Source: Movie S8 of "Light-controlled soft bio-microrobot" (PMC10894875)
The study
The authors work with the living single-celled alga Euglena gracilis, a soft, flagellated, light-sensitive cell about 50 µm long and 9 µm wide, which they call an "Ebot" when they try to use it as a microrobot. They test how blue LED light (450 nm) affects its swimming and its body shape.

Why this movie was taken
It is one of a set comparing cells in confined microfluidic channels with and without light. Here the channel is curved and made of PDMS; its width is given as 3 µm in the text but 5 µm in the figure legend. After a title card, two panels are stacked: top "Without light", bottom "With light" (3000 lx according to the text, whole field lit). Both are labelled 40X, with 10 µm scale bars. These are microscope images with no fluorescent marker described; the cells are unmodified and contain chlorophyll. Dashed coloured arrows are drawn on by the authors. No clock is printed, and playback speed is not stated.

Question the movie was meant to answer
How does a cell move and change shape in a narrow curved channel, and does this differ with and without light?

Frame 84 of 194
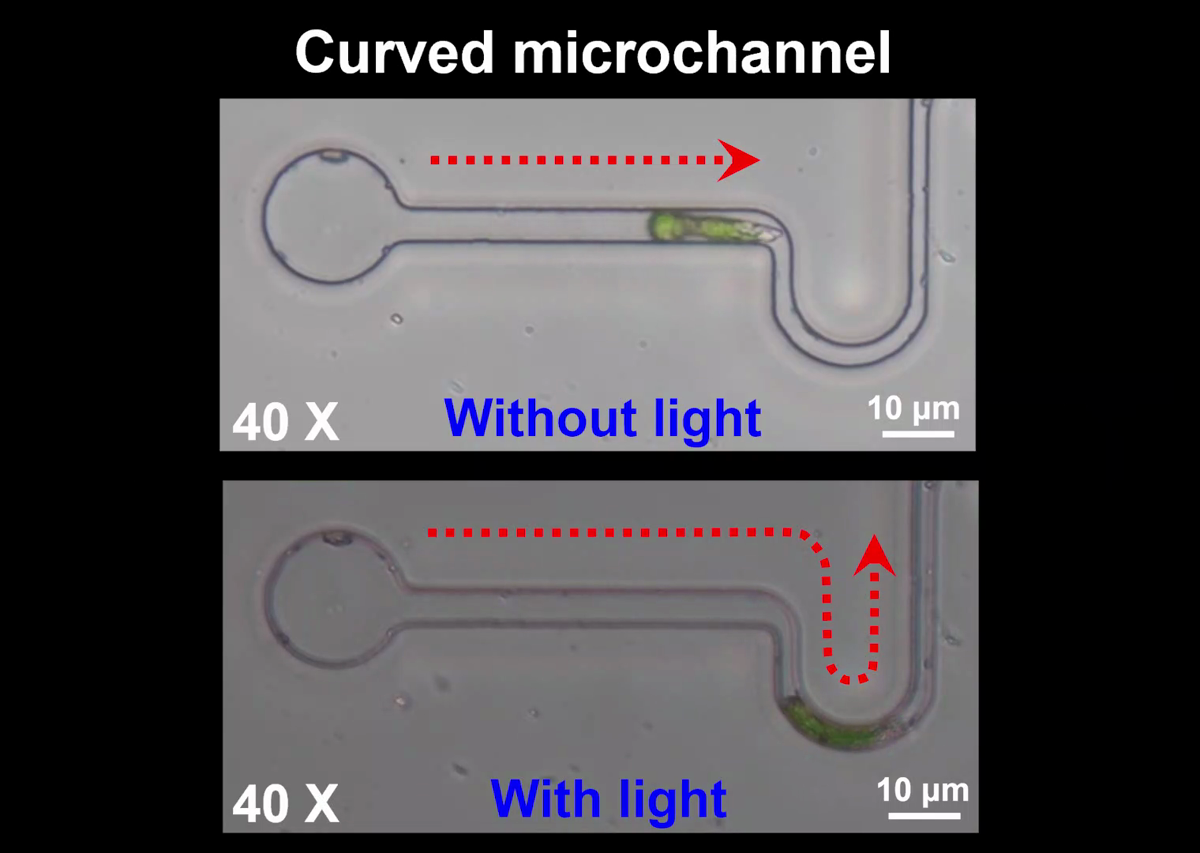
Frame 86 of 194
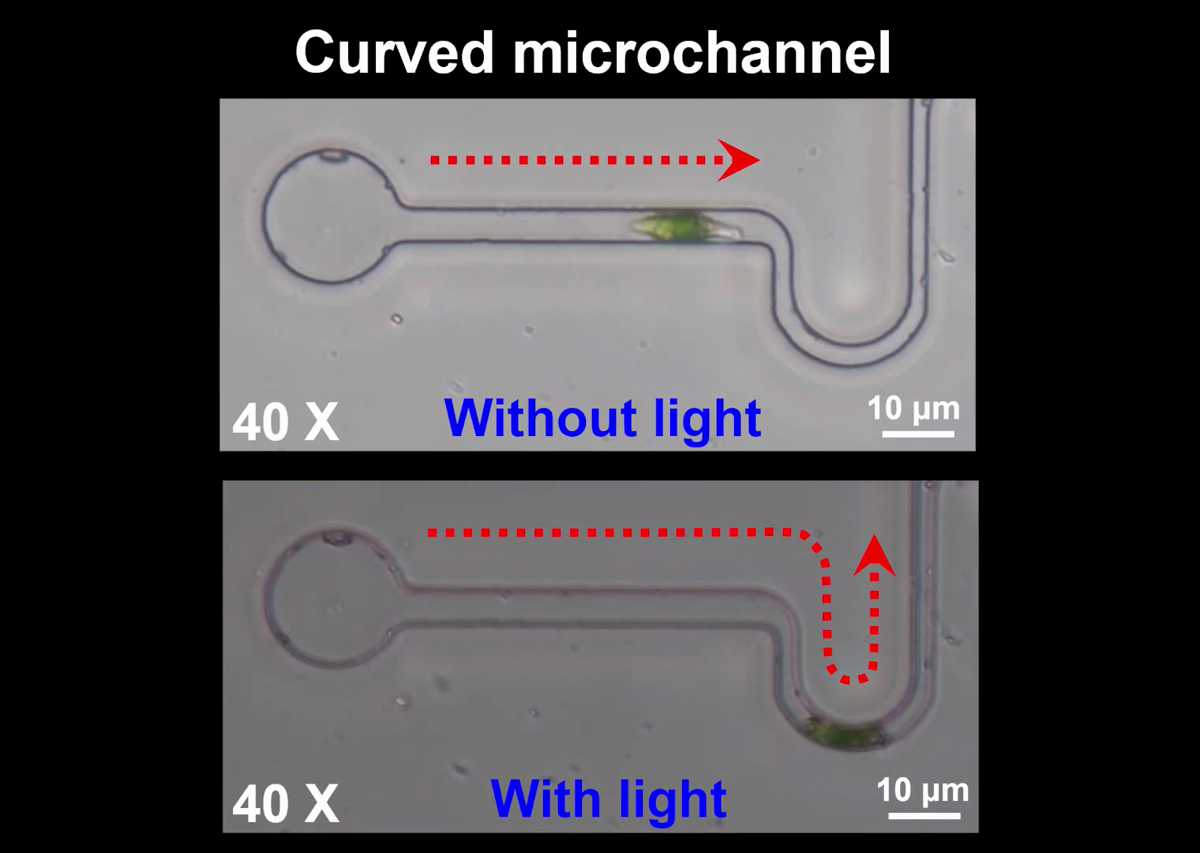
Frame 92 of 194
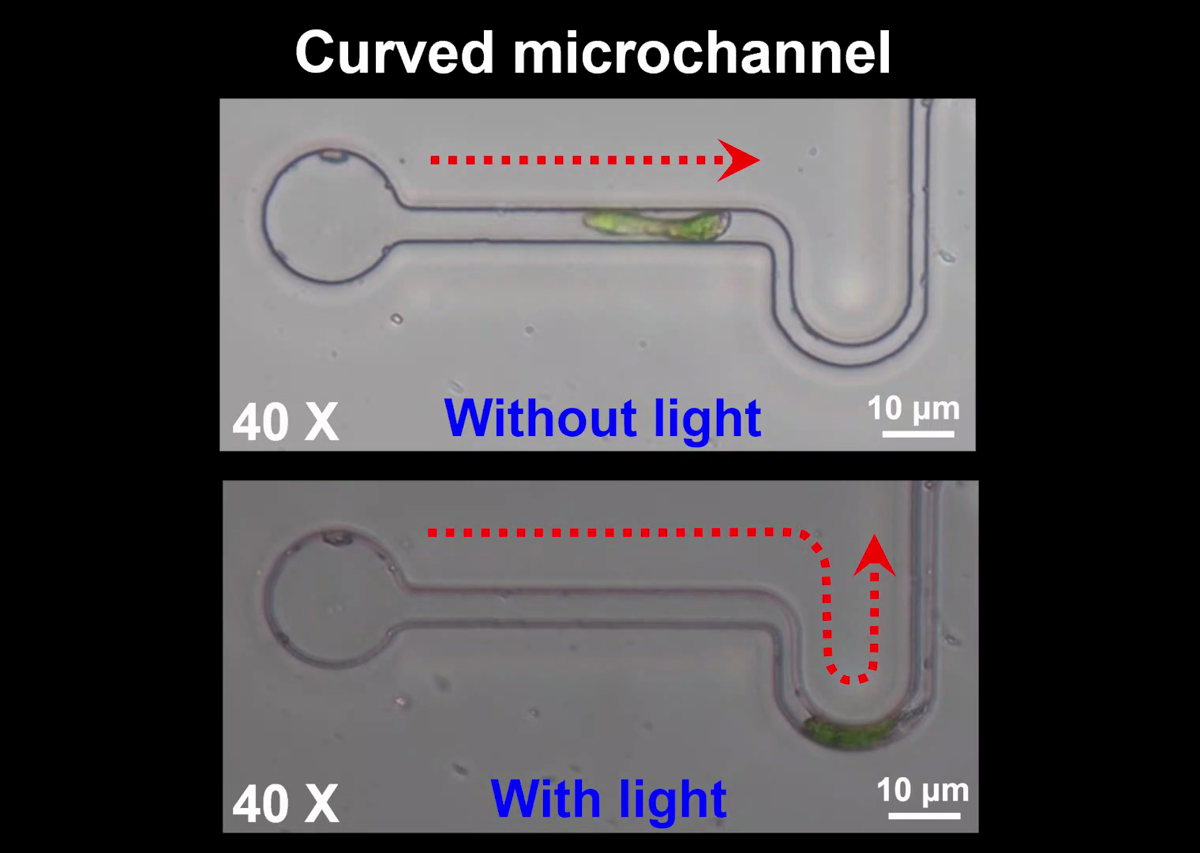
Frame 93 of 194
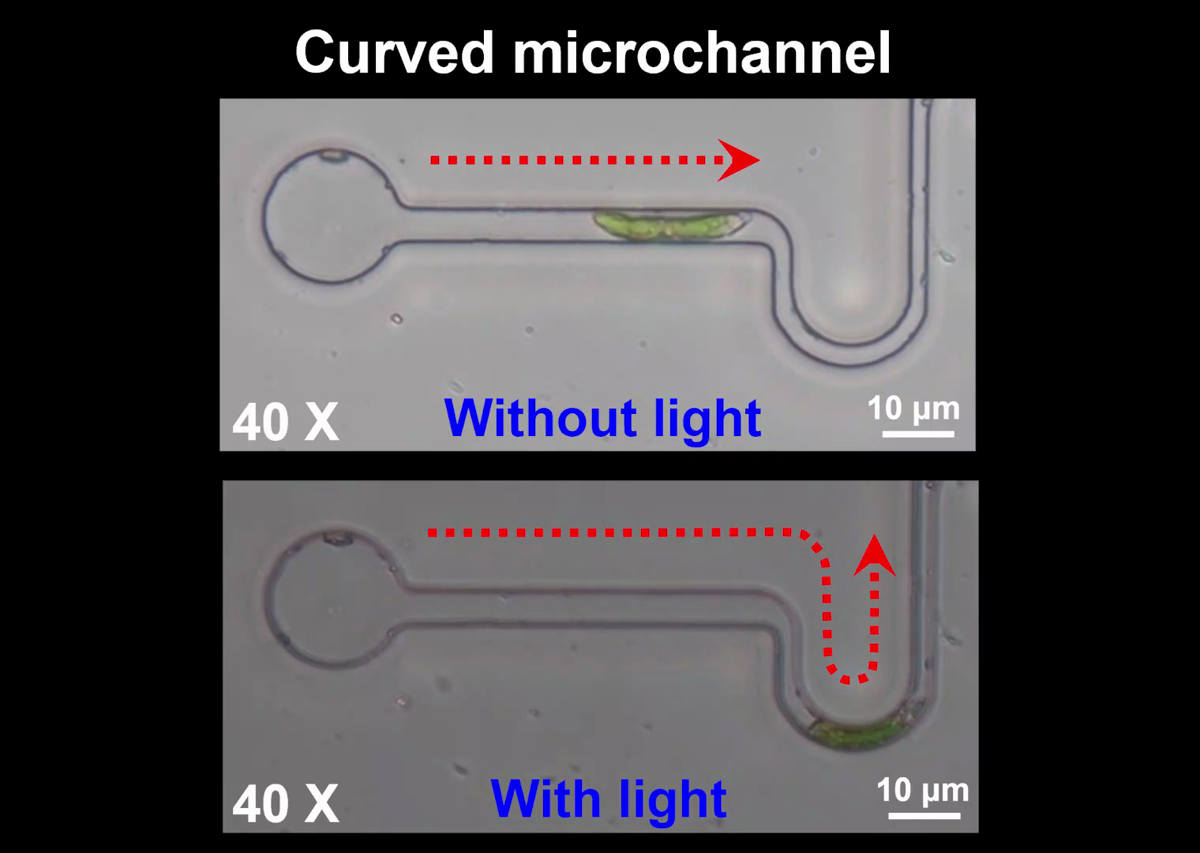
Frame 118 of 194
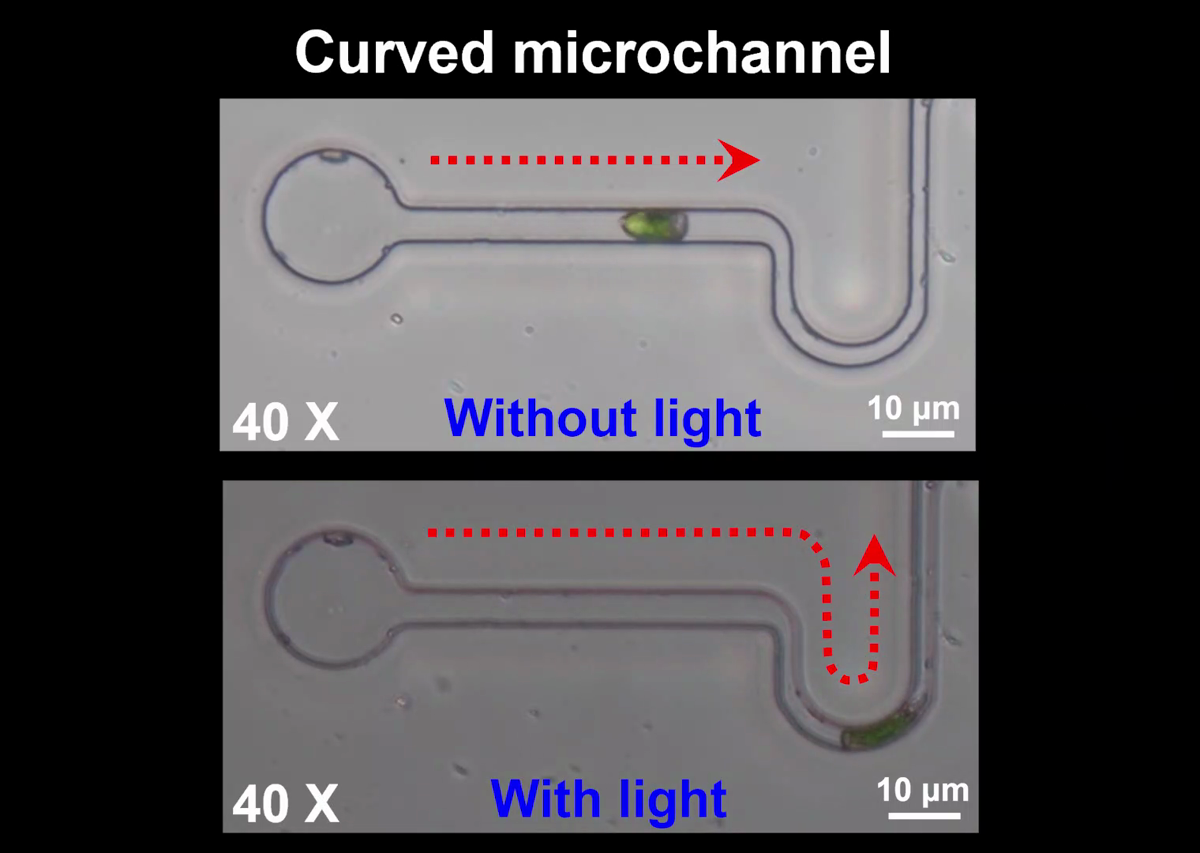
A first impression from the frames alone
A wall-touching bulge stays nearly fixed in the channel while the body passes it in either direction. Frames and notes: the swelling shifts from rear or mid-body to the front as the cell moves backward (84-92, 118-130). It shifts from front to rear as the cell moves forward (about 99-101 and 133-135). In each case it stays within a few µm of one place in the channel. Established: Euglena metaboly can crawl under confinement by pushing travelling bulges against walls. Inference: the bulge is a moving grip, and the direction of its travel along the body sets the direction of crawling. Frequent reversals would then explain how so much deformation gives almost no net travel. The unusual part is one cell reversing the wave repeatedly.

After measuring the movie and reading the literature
Trapped alga's bulge runs headward as cell backs up
An unlit Euglena stuck before a channel corner repeatedly forms a swelling that shifts from tail to head while the cell slips backward; its returns forward are mostly a new tail swelling replacing the old one or the whole cell sliding, though some true reversal of the swelling cannot be ruled out.

What could not be tested comes first: no force, flagellum or full-rate image is available, so gripping and propulsion remain inference, and separating a reversed wave from a replaced swelling came out undecided.

The unlit cell, stuck before the corner, lengthens and rounds up repeatedly, covering 97 µm of path for a net 3.5 µm backward. The first reader saw a swelling that stays put while the body passes it either way.

The backward part is seen. Automatic detection found seven tail-to-head episodes in frames 84-136; the body midpoint moved backward in six of seven, by 1.3 to 8.4 µm, and the bulge moved less than 3 µm in four of those six (images). Pigment, a better guide to mass, moved backward in four of six and forward in two. Part of the motion is therefore ends swapping sides around a nearly still mass. The bulge-body slope of 0.27 rules out rigid carriage, but geometry gives most of the correlation (-0.51 against a null of -0.30), and the residual test showed nothing (-0.06).

The forward part is mostly not as described. In both named surges the swelling moved 5.8 µm forward with the pigment, each starting with a nearly rigid step. Of eight head-to-tail episodes, five contain a jump, and coexisting swellings (83-84, 93, 122-123, 129-131) show that a new tail bulge often replaces the head bulge. But three of eight are gradual, one (104-109) fits the first reader's account, and a second bulge measure keeps the swelling within 2 µm in four of seven. After the cell turns round, 158-163 also looks like a head-to-tail shift with head-first motion. I therefore withdraw a strict one-direction wave; reversal remains possible.

Sampling is coarse, perhaps 2.4 to 4.4 s per frame from Fig. 3i, so surges of one to three frames are weakly resolved.

None of three other movies opened repeats the pattern, though these are poor controls. The lit cell fills its channel.

The paper's text and captions say only that the unlit cell turned back; Fig. 3i shows the lit cell, and the Fig. S12 image could not be opened. Nearest opened paper, PMC6283989, describes head-to-tail expansion waves giving forward motion. What may be new is only the opposite direction with backward motion, in one cell; the unopened Noselli 2019 may already show it. An ordinary behaviour in a new instance, scored low.

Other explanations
1. First reader: a moving grip whose wave truly reverses. For: 104-109 (bulge -2.9, body +3.8, pigment +1.4), the second measure in 4 of 7 falls, and 158-163 after turning. Against: both named forward episodes carry the bulge 5.8 µm with the pigment, and 5 of 8 falls contain jumps. About 20% as the main account of the forward half; not excluded.
2. Pure shape change round a nearly still mass: for, shift null -0.30, residual test -0.06, pigment forward in 2 of 6 back-strokes; against, pigment 1.9-3.5 µm backward in three. About 20% as the main cause; certainly contributes.
3. Drag in fluid or on roof/floor rather than side-wall grip: not separable; the clear tip overlies the wall line at 137-144 and the paper calls its 2D straight channel 'uncovered'. A variant on where force acts.
4. Undersampling or compression: back-strokes last up to 7 frames, so unlikely for the longer ones; a serious limit for forward surges of 1-3 frames. Flash steps identified. About 5% for the whole pattern.

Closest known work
Nearest opened: PMC6283989 (EuMoBot, passages read): euglenoid movement as a peristalsis-like expansion wave from anterior to posterior giving forward motion, with a robot whose cycle resets at the front. Same: travelling swelling moves the body opposite to the wave, with resets. Differs: here tail to head with backward motion, in one confined E. gracilis. What is left as new: only that direction, in 6 of 7 episodes of one cell.
PMC8075587 (passages opened): E. gracilis often shows metaboly under confinement; cites Noselli et al. 2019; no bulge tracking in passages read.
Noselli et al. 2019 (Nature Physics, confinement and crawling): likely closest, not openable (PMC6522345 tried from memory); may already report this direction, so novelty is untested.
PMC8537169 (not opened; abstract): E. gracilis confined in a microfluidic device, eyespot and flagellum regeneration.

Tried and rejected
My earlier statement that the wave has one direction and only resets was narrowed: automatic detection found 3 of 8 gradual falls in the window and more outside it. Hand-picked episodes were replaced by automatic ones. Peak-only tracking jumps between coexisting swellings. Full-height width saturates. Correlation as proof of grip rejected by the shift null and the residual test. Cross-movie pipeline is rough: it misses the colourless tip, and S7 has an obstacle. Speeds not computed: no clock for the unlit panel.

